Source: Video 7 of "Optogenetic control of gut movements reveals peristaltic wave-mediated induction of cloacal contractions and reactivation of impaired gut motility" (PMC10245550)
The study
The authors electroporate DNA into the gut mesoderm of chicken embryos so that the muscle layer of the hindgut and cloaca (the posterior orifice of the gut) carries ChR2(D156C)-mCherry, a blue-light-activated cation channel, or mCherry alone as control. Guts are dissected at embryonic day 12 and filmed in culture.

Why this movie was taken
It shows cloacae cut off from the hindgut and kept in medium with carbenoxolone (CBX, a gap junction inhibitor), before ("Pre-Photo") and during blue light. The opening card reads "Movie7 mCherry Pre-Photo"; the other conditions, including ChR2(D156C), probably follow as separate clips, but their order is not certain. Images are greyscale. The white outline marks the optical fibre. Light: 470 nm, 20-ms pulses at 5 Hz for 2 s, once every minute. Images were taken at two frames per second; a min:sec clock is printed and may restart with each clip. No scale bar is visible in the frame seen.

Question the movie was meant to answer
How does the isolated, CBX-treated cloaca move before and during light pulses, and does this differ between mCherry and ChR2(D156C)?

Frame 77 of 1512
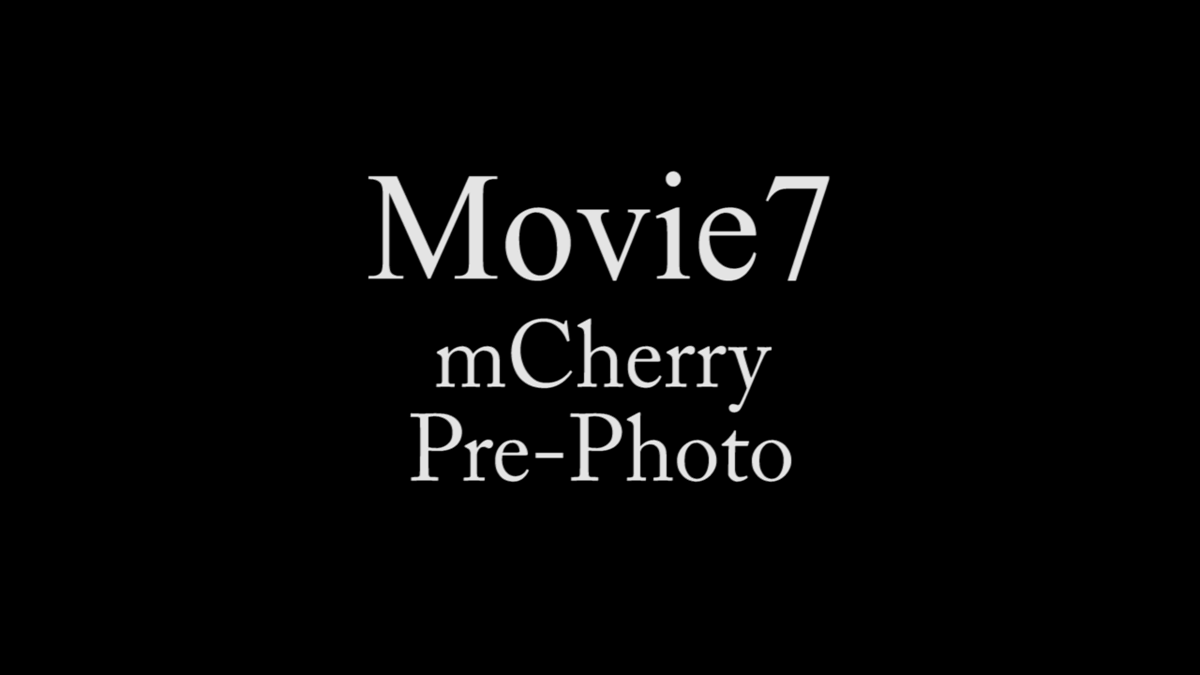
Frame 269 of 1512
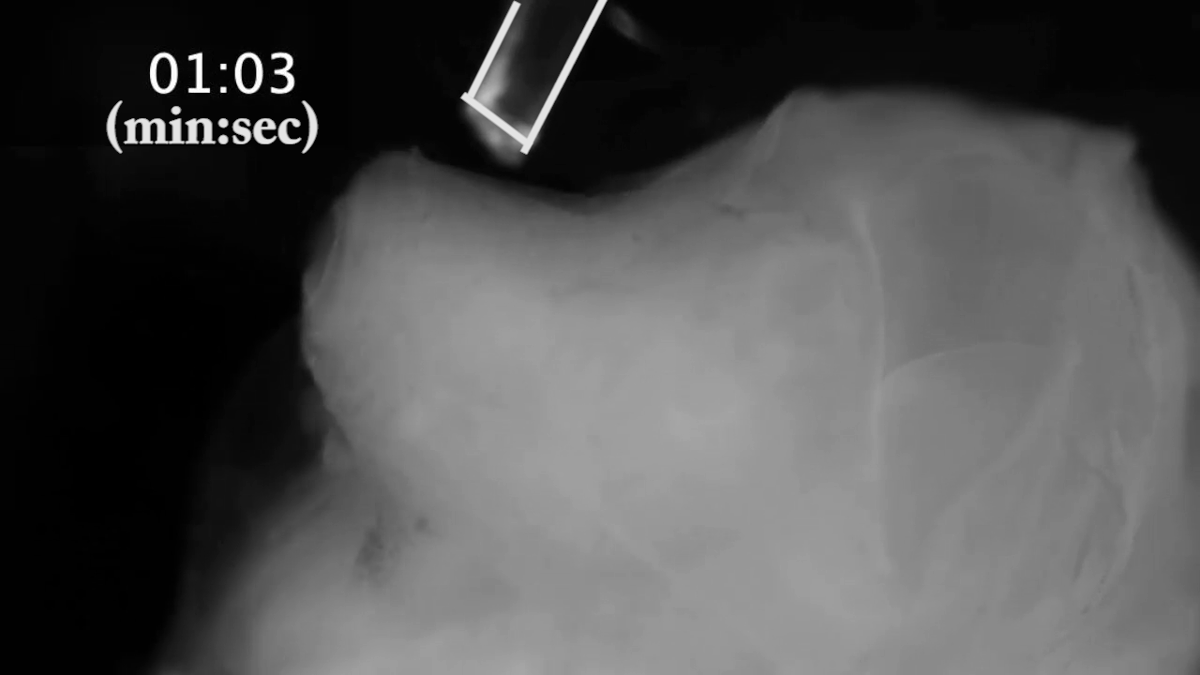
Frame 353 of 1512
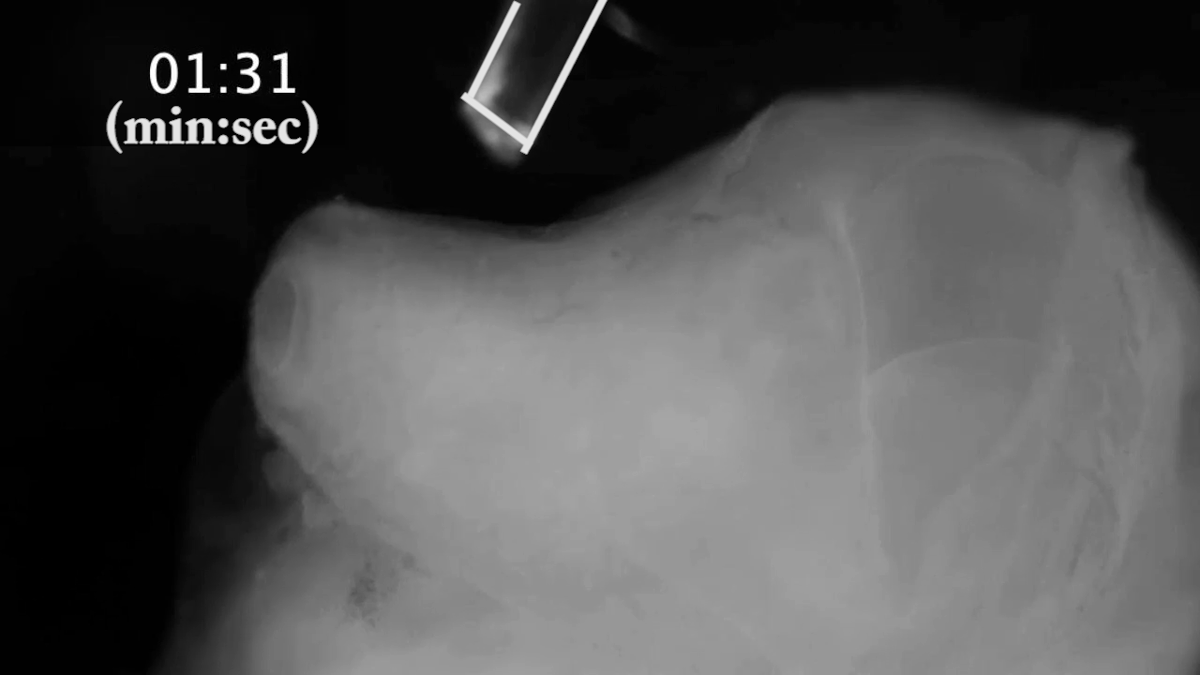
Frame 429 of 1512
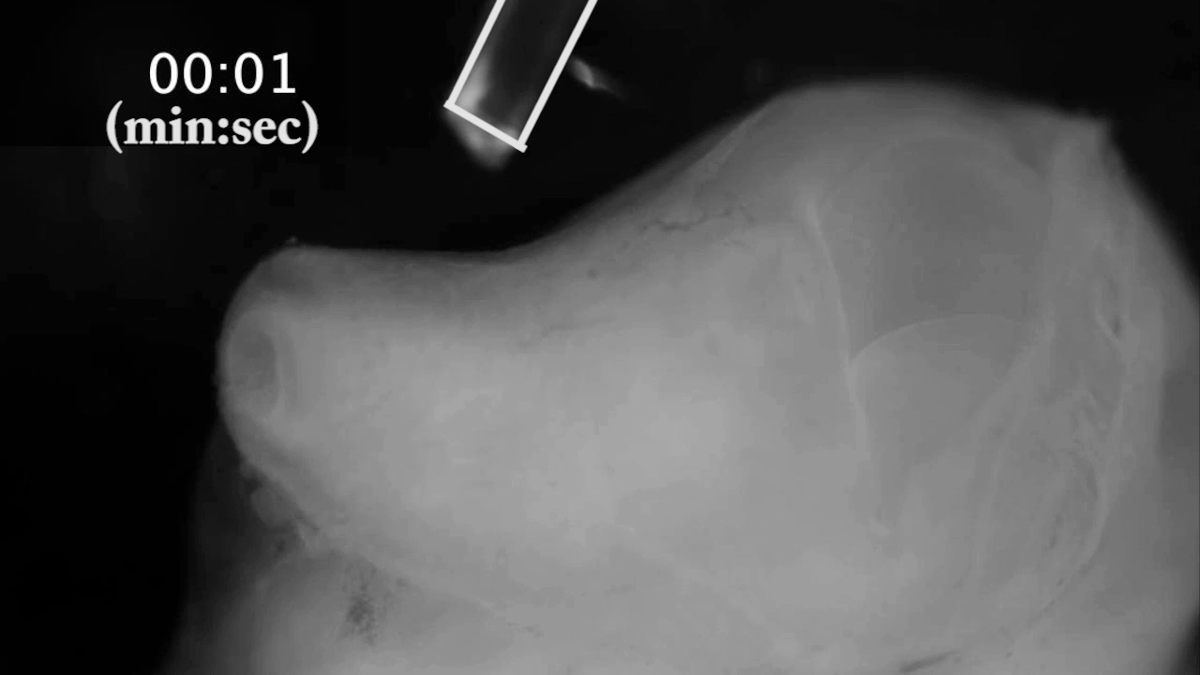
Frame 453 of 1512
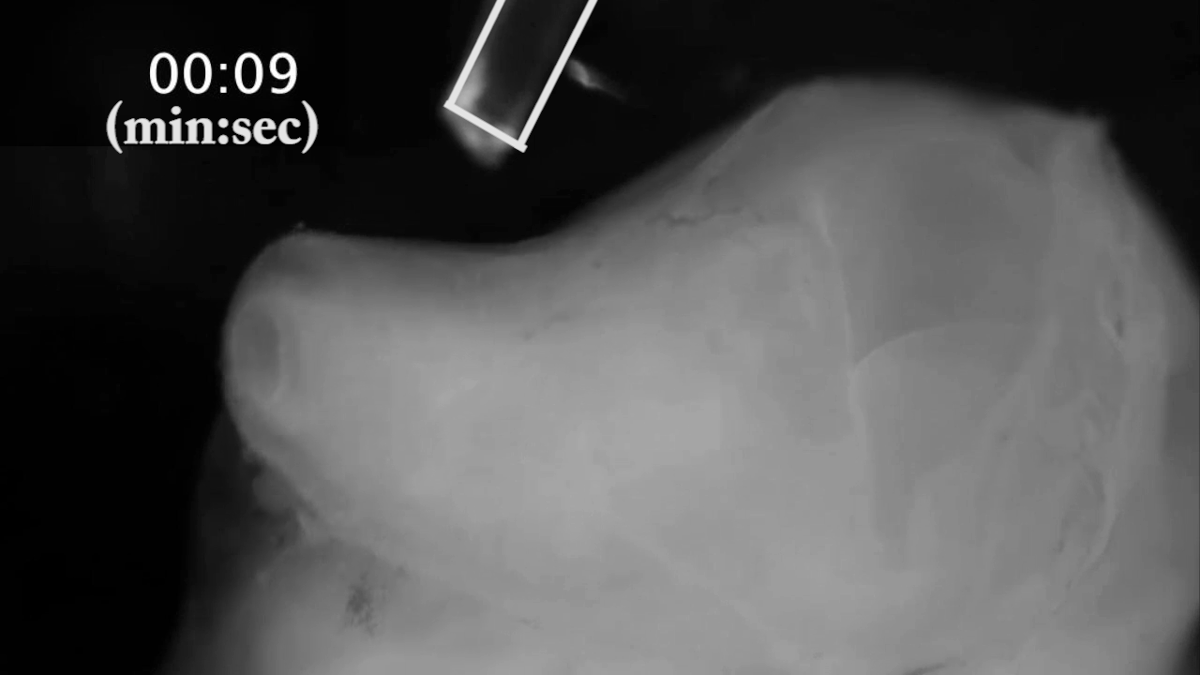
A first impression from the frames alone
Isolated, carbenoxolone-treated cloacae contract vigorously without light. Both cloacae make repeated large bends in the absence of hindgut and with gap junctions nominally inhibited. The notes record that isolated E12 cloacae were reported to lose their strong contractions once cut off, and that the untreated isolated cloaca of Movie 5 is nearly still before light. Inference: carbenoxolone may unmask local pacemakers normally held quiet by electrical load from their neighbours, or act on another target. Without an untreated recording of the same tissue this remains a correlation across specimens.

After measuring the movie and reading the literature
Gap-junction drug restarts quieted cloacae: already reported
Chick cloacae cut away from the hindgut and bathed in a gap junction blocker do bend strongly without any light, but the paper itself reports and counts this, with before-and-after and water controls, and already argues that it releases a hidden contraction ability.

What cannot be tested here comes first: no movie measures cell coupling, calcium or voltage, so whether gap junctions are the target is open. The two Movie 7 cloacae were in carbenoxolone (CBX) from the time of cutting, so they have no record of their own before the drug.

The embryonic day 12 chick cloaca contracts when a hindgut wave reaches it and falls quiet once cut away (PMC8874353). The first reader saw that cut-off cloacae in CBX bend strongly before any light.

That is right in 2 of 2 unlit clips. The lip bends five times in about 89 s in the mCherry cloaca and five times in about 121 s in the ChR2 cloaca. In eight measured bends the lip moves far more than the body; the fibre stays within 1 px in seven and reads about 3 px in the eighth. The mCherry body does rock, by up to 15 px. The clips may show active stretches: the 10-min traces also contain long quiet ones.

The movement repeats in the one other CBX specimen filmed, which goes from no bends before the drug to two after it. It is absent in three of three specimens without drug or light, and in the one filmed after water.

The paper reports all of this. In Figure 5, six of six cloacae go from 0-1 to about 9-19 peaks per 10 min with CBX. In Figure 6, eight of eight unlit CBX cloacae contract. The text proposes a latent ability to contract, held back by gap-junction-mediated signals. So the reader's statement that this is only a correlation across specimens is mistaken.

One result goes against a pure drug effect: water alone raised the average from 0 to 3 peaks, significantly. Handling or time therefore adds something, though every CBX cloaca lies above every water one.

The mechanism is inference. Relief of electrical load on pacemakers (the reader), loss of a spreading suppressor such as nitric oxide (the authors) and an action away from gap junctions all fit. At the same dose CBX lowers IP3-driven calcium release in endothelium, and in chick hindgut-muscle organoids it left synchrony within muscle and within pacemaker cells unaffected. On the other side, CBX and a related blocker both sped up those organoids. The nearest paper is the source itself; what is left as new is a named mechanism that nobody tested here.

Conclusion: a real drug effect, already measured and interpreted by the authors. Low interest as a new finding.

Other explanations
1. CBX acting off gap junctions on muscle, interstitial cells or nerves (about 45%). For: 100 uM CBX inhibits IP3-mediated calcium release and depolarises mitochondria in endothelium; in chick hindgut-muscle organoids 100 uM CBX left SMC-SMC and ICC-ICC calcium synchrony unaffected. Against: reduced calcium release does not simply predict more contraction, and in the same organoids both CBX and 18b-GA shortened intervals, as a shared target would (though the two drugs are chemically related).
2. Loss of a suppressor spread through junctions, for example nitric oxide (authors' proposal). Untested.
3. Relief of electrical load on pacemakers (first reader). Compatible, untested.
4. Medium exchange or elapsed time (about 5% as the sole cause). For: water raised the average from 0 to 3 peaks, P<0.05, with 5 of 6 water dots above zero in Fig 5C. Against: all 6 CBX dots lie above all 6 water dots, P<0.01.
5. Drift, brightness or imaging light (about 1%). Fibre still in 7 of 8 bends; untreated cloacae do not bend.
6. ChR2 leak (about 1%). 4 of 4 mCherry cloacae contract.

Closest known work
Nearest: PMC10245550 (opened, source): same result and the same general interpretation; what is left is only the naming of electrical load instead of a spreading suppressor, which is untested.
PMC8874353 (opened): isolated E12 cloaca ceases its acute contractions; no CBX in the passages read.
PMC12373395 (opened): chick hindgut-muscle organoids; 100 uM CBX and 18b-GA do not stop contraction, intervals shorten (CBX median 14.0 to 11.9; 18b-GA 14.7 to 7.7), and only ICC-SMC latency changed. Organoids were already active; the cloaca was not.
PMC11903454 (opened in part): caecum fragments reveal latent rhythms suppressed in the intact organ; same idea, by cutting rather than by drug.
PMC9328419 (opened): off-target action of CBX, in endothelium.

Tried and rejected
Whole-run flow over all clips timed out and was redone. Leftmost-edge tracking failed for mCherry and was redone within the lip rows. Movie 5 flow was redone without the title card. Stage drift was rejected from fibre and body displacement. Brightness change was rejected from intensity CV. The claim that no untreated recording of the same tissue exists was rejected: Movie 6 and Fig 5 contain it. Light-evoked motion looked more like a constriction in the middle than the unlit lip bends, but this is 2 stimuli in 1 specimen, and an unlit event (1327>1339) looked similar, so it was dropped. Searches for CBX in adult gut returned nothing closer in the openly licensed set.

